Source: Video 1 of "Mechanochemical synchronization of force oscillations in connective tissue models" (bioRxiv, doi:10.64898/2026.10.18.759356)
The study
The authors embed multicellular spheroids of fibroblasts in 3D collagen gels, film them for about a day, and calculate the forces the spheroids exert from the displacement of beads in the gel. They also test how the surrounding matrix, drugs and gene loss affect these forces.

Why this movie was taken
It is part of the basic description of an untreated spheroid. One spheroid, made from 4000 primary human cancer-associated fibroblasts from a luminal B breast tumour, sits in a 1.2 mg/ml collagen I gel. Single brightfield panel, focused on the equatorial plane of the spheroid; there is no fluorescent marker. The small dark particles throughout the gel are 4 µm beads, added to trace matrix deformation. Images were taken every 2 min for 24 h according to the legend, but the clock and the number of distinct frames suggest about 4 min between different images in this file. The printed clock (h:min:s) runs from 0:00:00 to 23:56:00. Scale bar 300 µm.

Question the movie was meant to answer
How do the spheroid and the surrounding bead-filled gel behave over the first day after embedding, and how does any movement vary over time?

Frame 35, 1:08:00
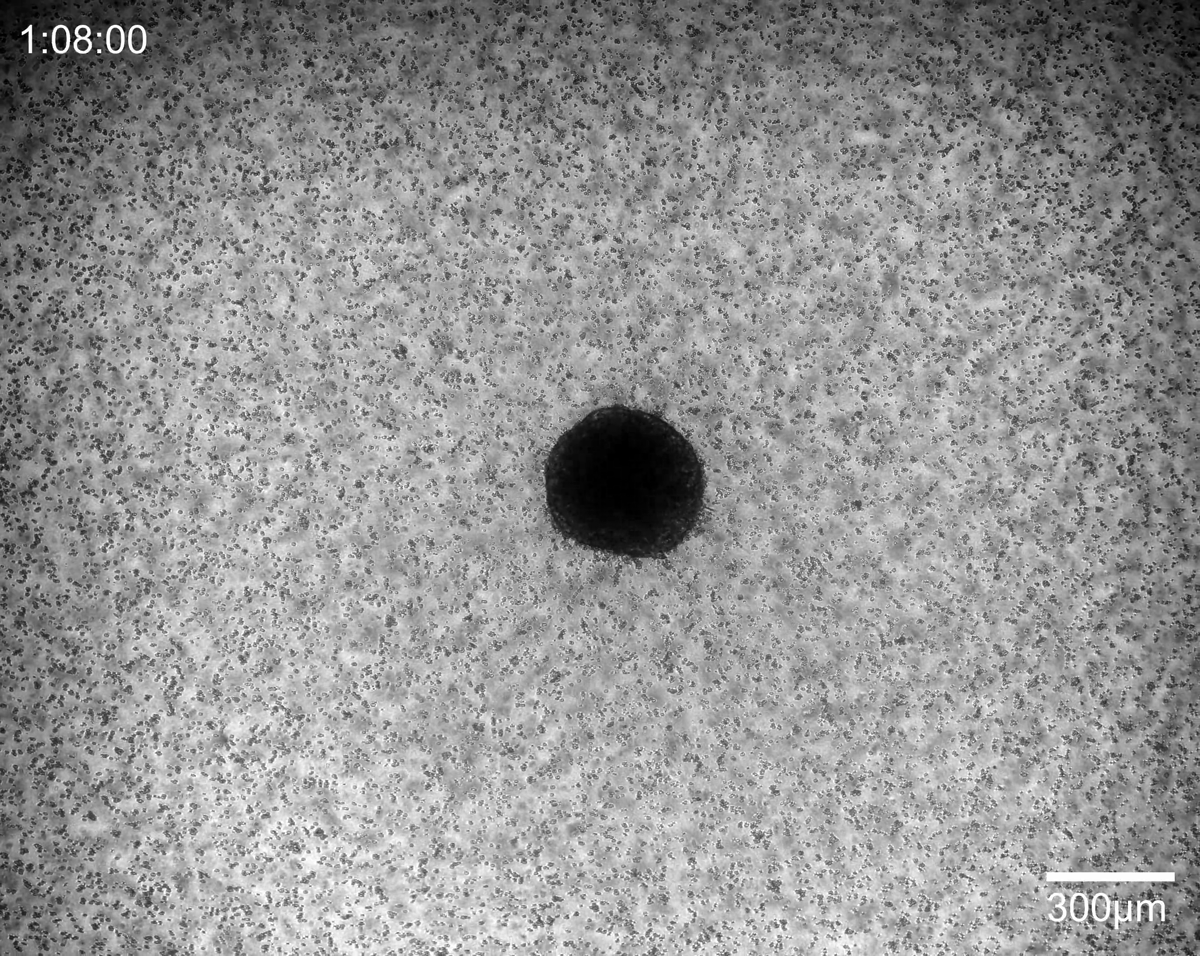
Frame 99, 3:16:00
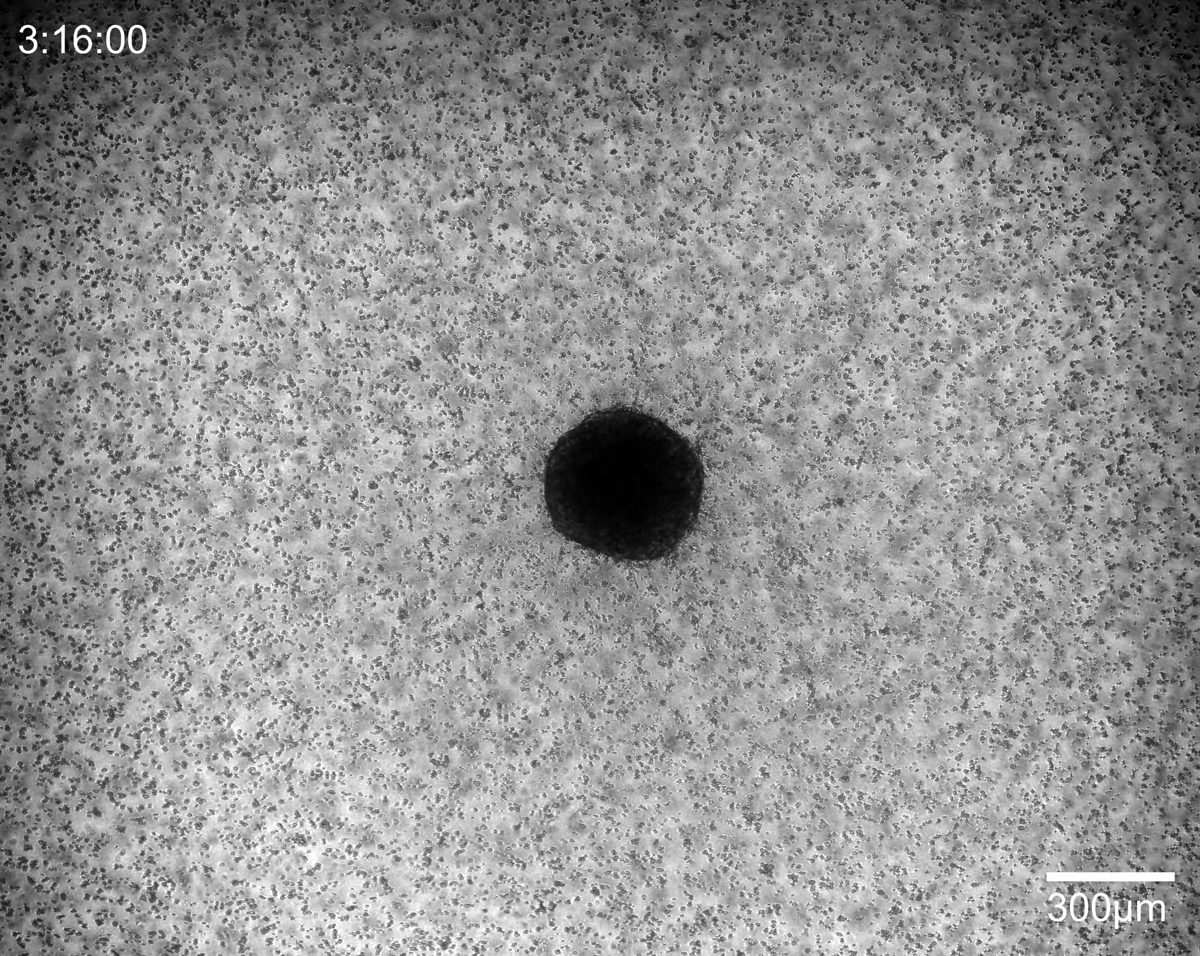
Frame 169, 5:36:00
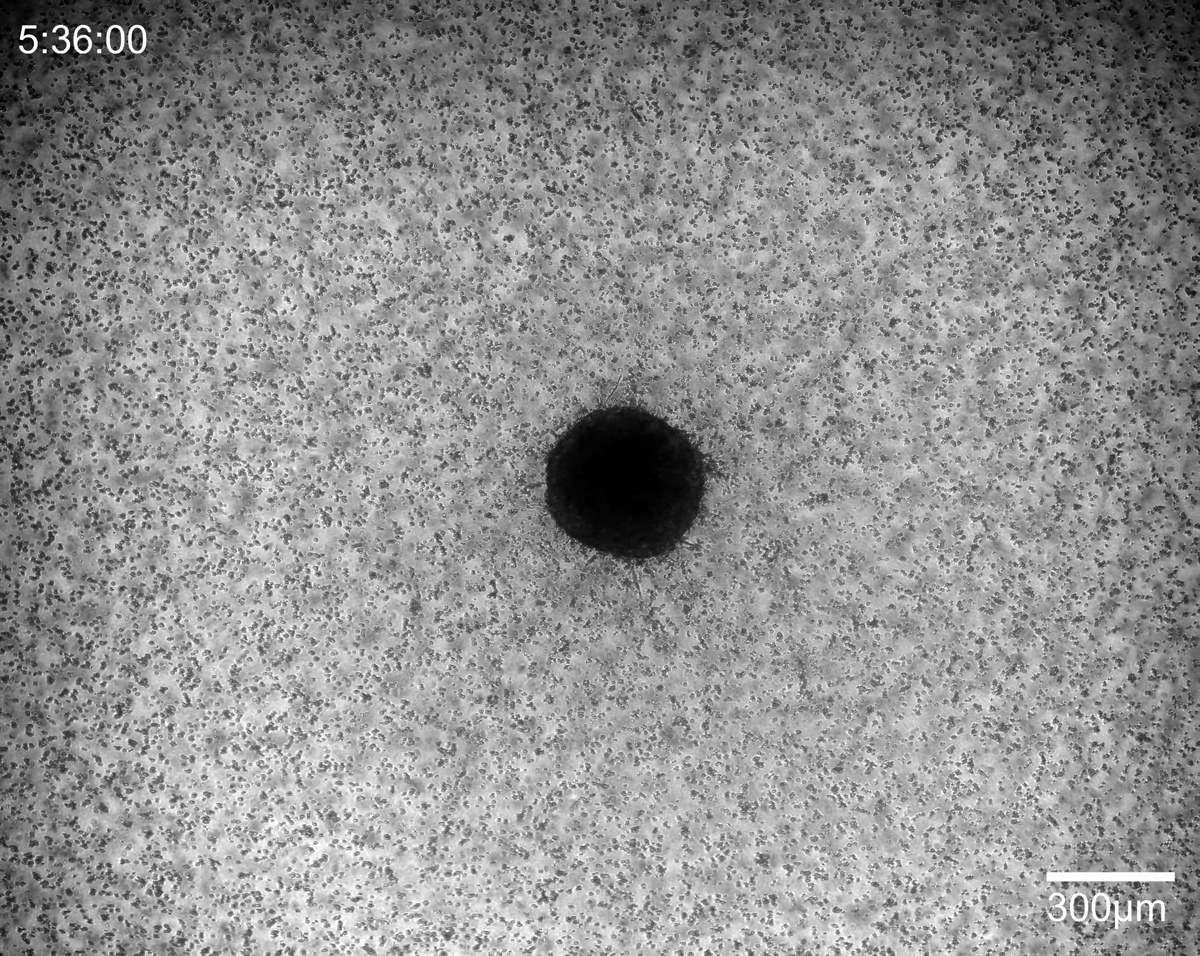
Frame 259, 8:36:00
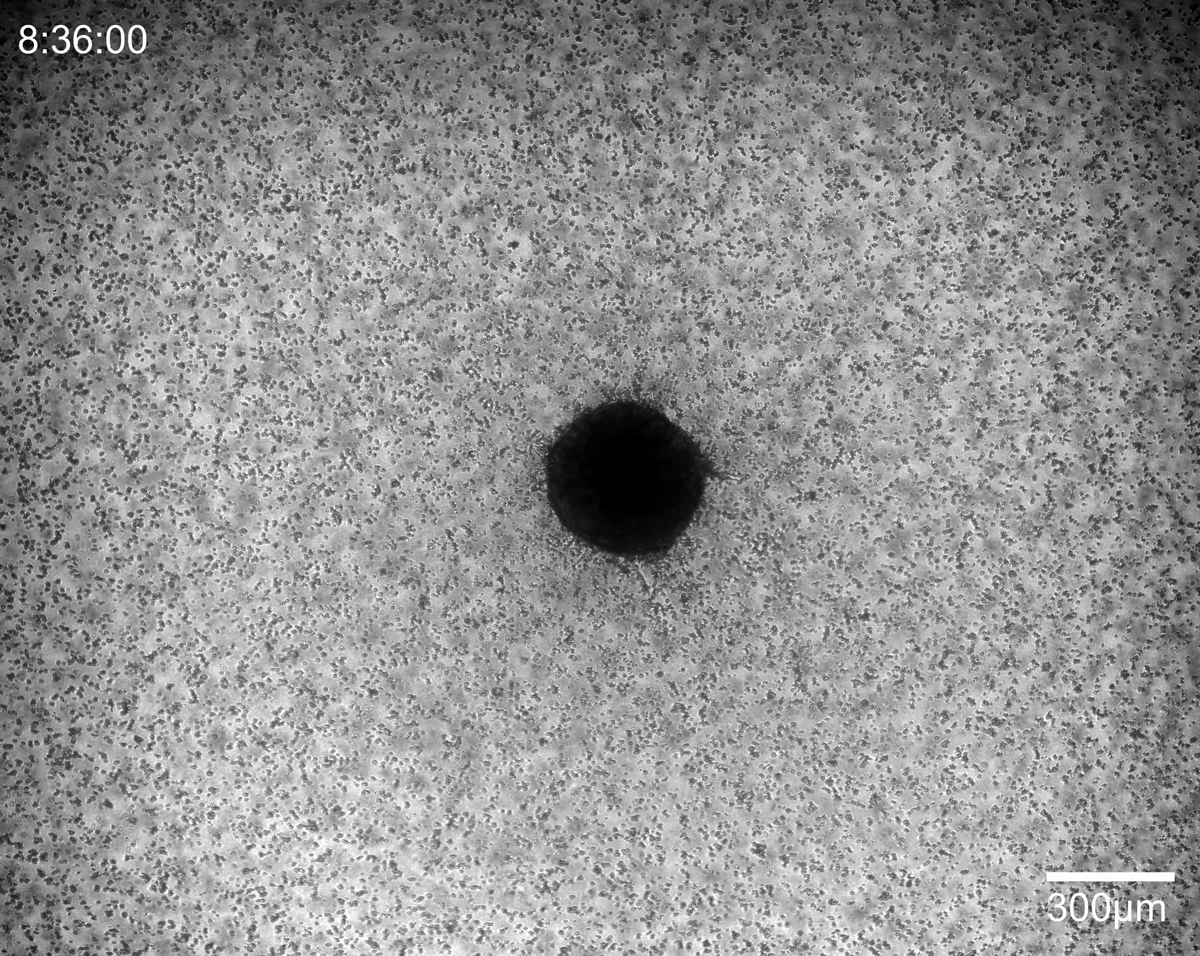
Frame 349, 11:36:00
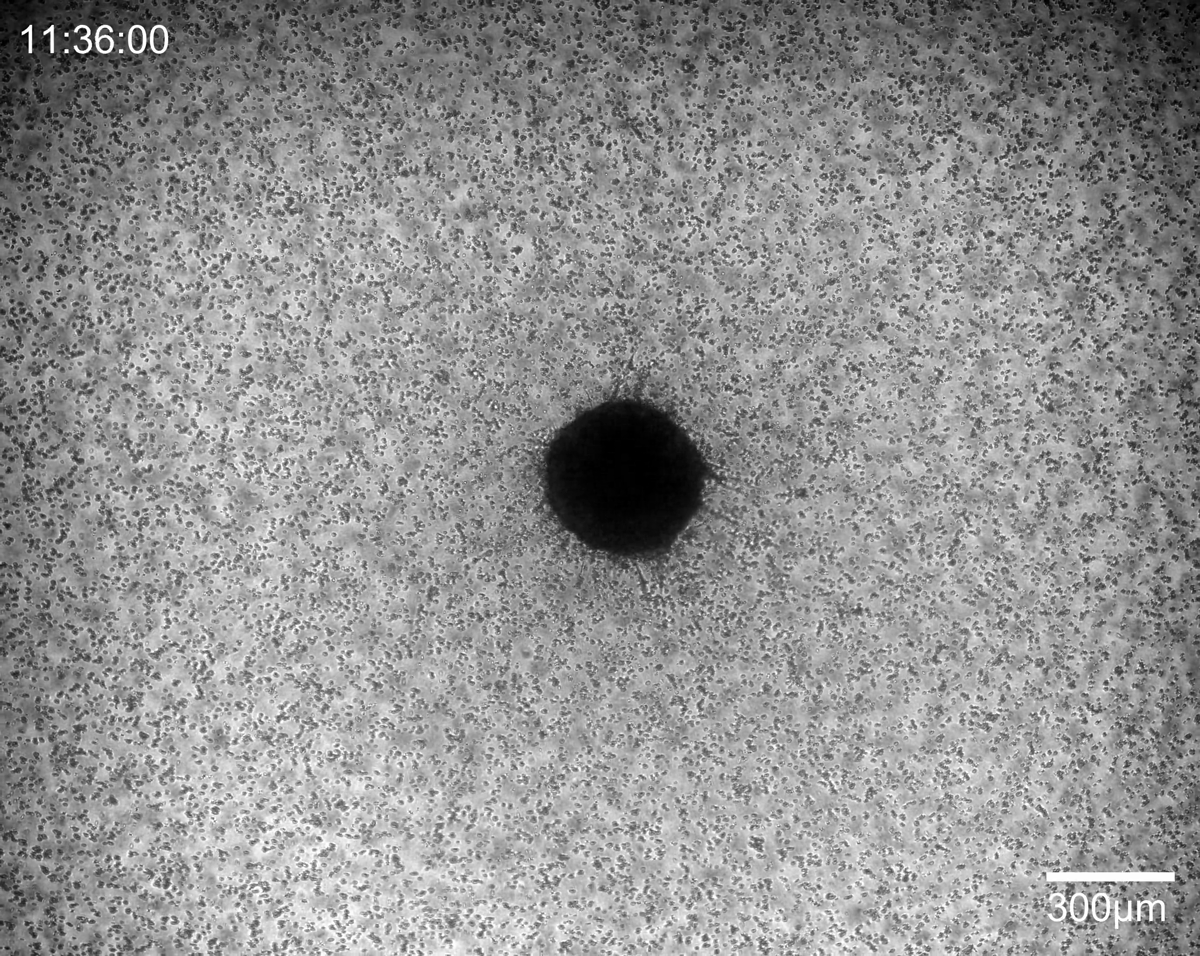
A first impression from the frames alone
Several thousand fibroblasts release and rebuild their pull together, about every 25 min, all day. About fifty times the gel steps outward on every side within one or two 4-min images. The cells then reel it back in over the following 20-40 min. Both the direction (outward everywhere) and the outward movement of the rim exclude stage drift. Established work describes collective twitching of luminal B breast cancer cell spheroids in collagen (PMC7192581). Here the cells are stromal fibroblasts, which should be mesenchymal and loosely coupled, so what synchronises them is unexplained. Calcium cycles in single myofibroblasts (about 65-84 s, PMC3653915) are much too fast to set the period directly. Inference: the cells behave as one coupled mechanical oscillator.

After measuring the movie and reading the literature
Fibroblast ball relaxes its grip every half hour
In this movie a ball of a few thousand tumour fibroblasts let go of the surrounding gel 52 times in a day, about every 27 minutes and on nearly every occasion on all sides, which is the main result the paper itself reports.

The observation is real. Around this one spheroid the gel creeps inward all day, interrupted by 52 abrupt outward steps, 27.3 min apart on average (CV 0.21). All 52 are net outward, 50 of 52 in every one of twelve sectors. A typical step is 3.2 um and fades only from 3.0 to 2.3 um out to about 1.1 mm. The rim moves with the gel, sharpness does not change, and the decline with radius is opposite to a magnification artefact. The same detector finds no inward event that does not follow a pulse. One figure is wrong: the gel returns to its earlier position in a median 8 min, not 20-40 min.

Some decisive tests cannot be made here. There is no cell-free gel and no calcium or Rho reporter in this movie, and beads outside cannot show that thousands of cells participate. Mechanism is therefore taken from the paper.

The other movies fit a cellular cause, one spheroid per condition. Median pulse size is 6.6 um in a control, 1.9 with Y-27632 and 1.4 with blebbistatin; 5.7 in another control and 1.4 with ERK inhibition. Timing is not shared between side-by-side panels. Neighbours 0.69 mm apart correlate at 0.85, those 1.5 mm apart at 0.29. Evidence against a simple reading: five pulses survive blebbistatin, coherence between quadrants drops to a median 0.34 with Y-27632, and healthy fibroblasts in Video 2 give only one pulse above 1 um. Regular whole-spheroid pulsing is thus not shown for fibroblasts in general.

'One coupled oscillator' is inference. The paper measures waves of 1300-2350 um/min at this cell number, which would look simultaneous at 4-min sampling, so a local starting site is not excluded. 'Unexplained' no longer holds: the paper offers calcium waves, connexin, Piezo1 and ERK evidence, although Gap27 raises pulse frequency rather than stopping pulses.

The supposed surprise also fails. The 2020 eLife paper reports the same synchronous, radially symmetric twitching and states that all its primary lines were breast cancer mesenchymal cells. The source paper reports and plots the present result as its main finding, and this movie's legend names it.

One loose end was tested and mostly closed. Only 7 of 51 pulses here show extra contraction before release, but another control gives 40 of 61, and Video 4 shows it directly. Nothing new is left for this finding.

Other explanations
1) Stage drift, focus or temperature/incubator cycling: about 0.01. For: weak brightness correlation 0.22; no cell-free gel control found in the passages I read. Against: divergence, decline with radius, rim movement, flat sharpness; no shared timing between panels and drug dependence; distance-dependent pair correlation. 
2) Passive gel fracture or slippage: about 0.03. Against: recovery in a median 8 min; the paper reports no visible fibre rupture; ERK inhibition lowers pulses while contractility is kept or raised. Not directly tested in this movie. 
3) One patch of cells starts a fast wave, or drives a passive body: about 0.2 for initiation at one site. At 1300-2350 um/min in 4000-cell spheroids a wave crosses half the rim in well under a minute, invisible at 4-min sampling; the paper fitted only one pulse in each of two 4000-cell spheroids. A purely passive remainder is less likely (50/52 in all sectors) but not excluded. 
4) Single-cell calcium cycles of about a minute set the period directly: unlikely from the mismatch the reader quotes for PMC3653915 (not opened). The paper shows calcium varying at about the pulse period.

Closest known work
Nearest opened: PMC7192581 (same group, eLife 2020). Same: spheroids of 4000 primary Luminal B cells in collagen, twitching in synchrony and radially symmetrically, each twitch complete in about 20 min with a relaxation of about 5 min. Its Methods say 'All primary cell lines used in this present study are breast cancer mesenchymal cells', so the reader's contrast (carcinoma cells then, fibroblasts now) is not supported. Differs: origin left unknown, twitching described as starting after 2 h or about 12 h. What is left as new relative to it (ERK, calcium, waves, pair synchrony) belongs to the source paper; nothing new is left for this finding. 
PMC7266637 (opened): correction of beads and volumes only. 
PMC13738475 (not opened separately): PMC copy of the source preprint. 
PMC3653915 (not opened): calcium oscillations in cultured myofibroblasts. 
PMC7710677 (not opened): Rho contraction pulses within single cells.

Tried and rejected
Drift, focus, brightness. Shared clock-time pulses across panels and movies (none). Pulse size against preceding or next interval (r = -0.07, -0.21; no load-and-slip rule); serial interval correlation 0.48 may be slow trend. Release without prior contraction as a general feature (rejected by other movies). Carcinoma-versus-fibroblast contrast (rejected). Recovery of 20-40 min (rejected).

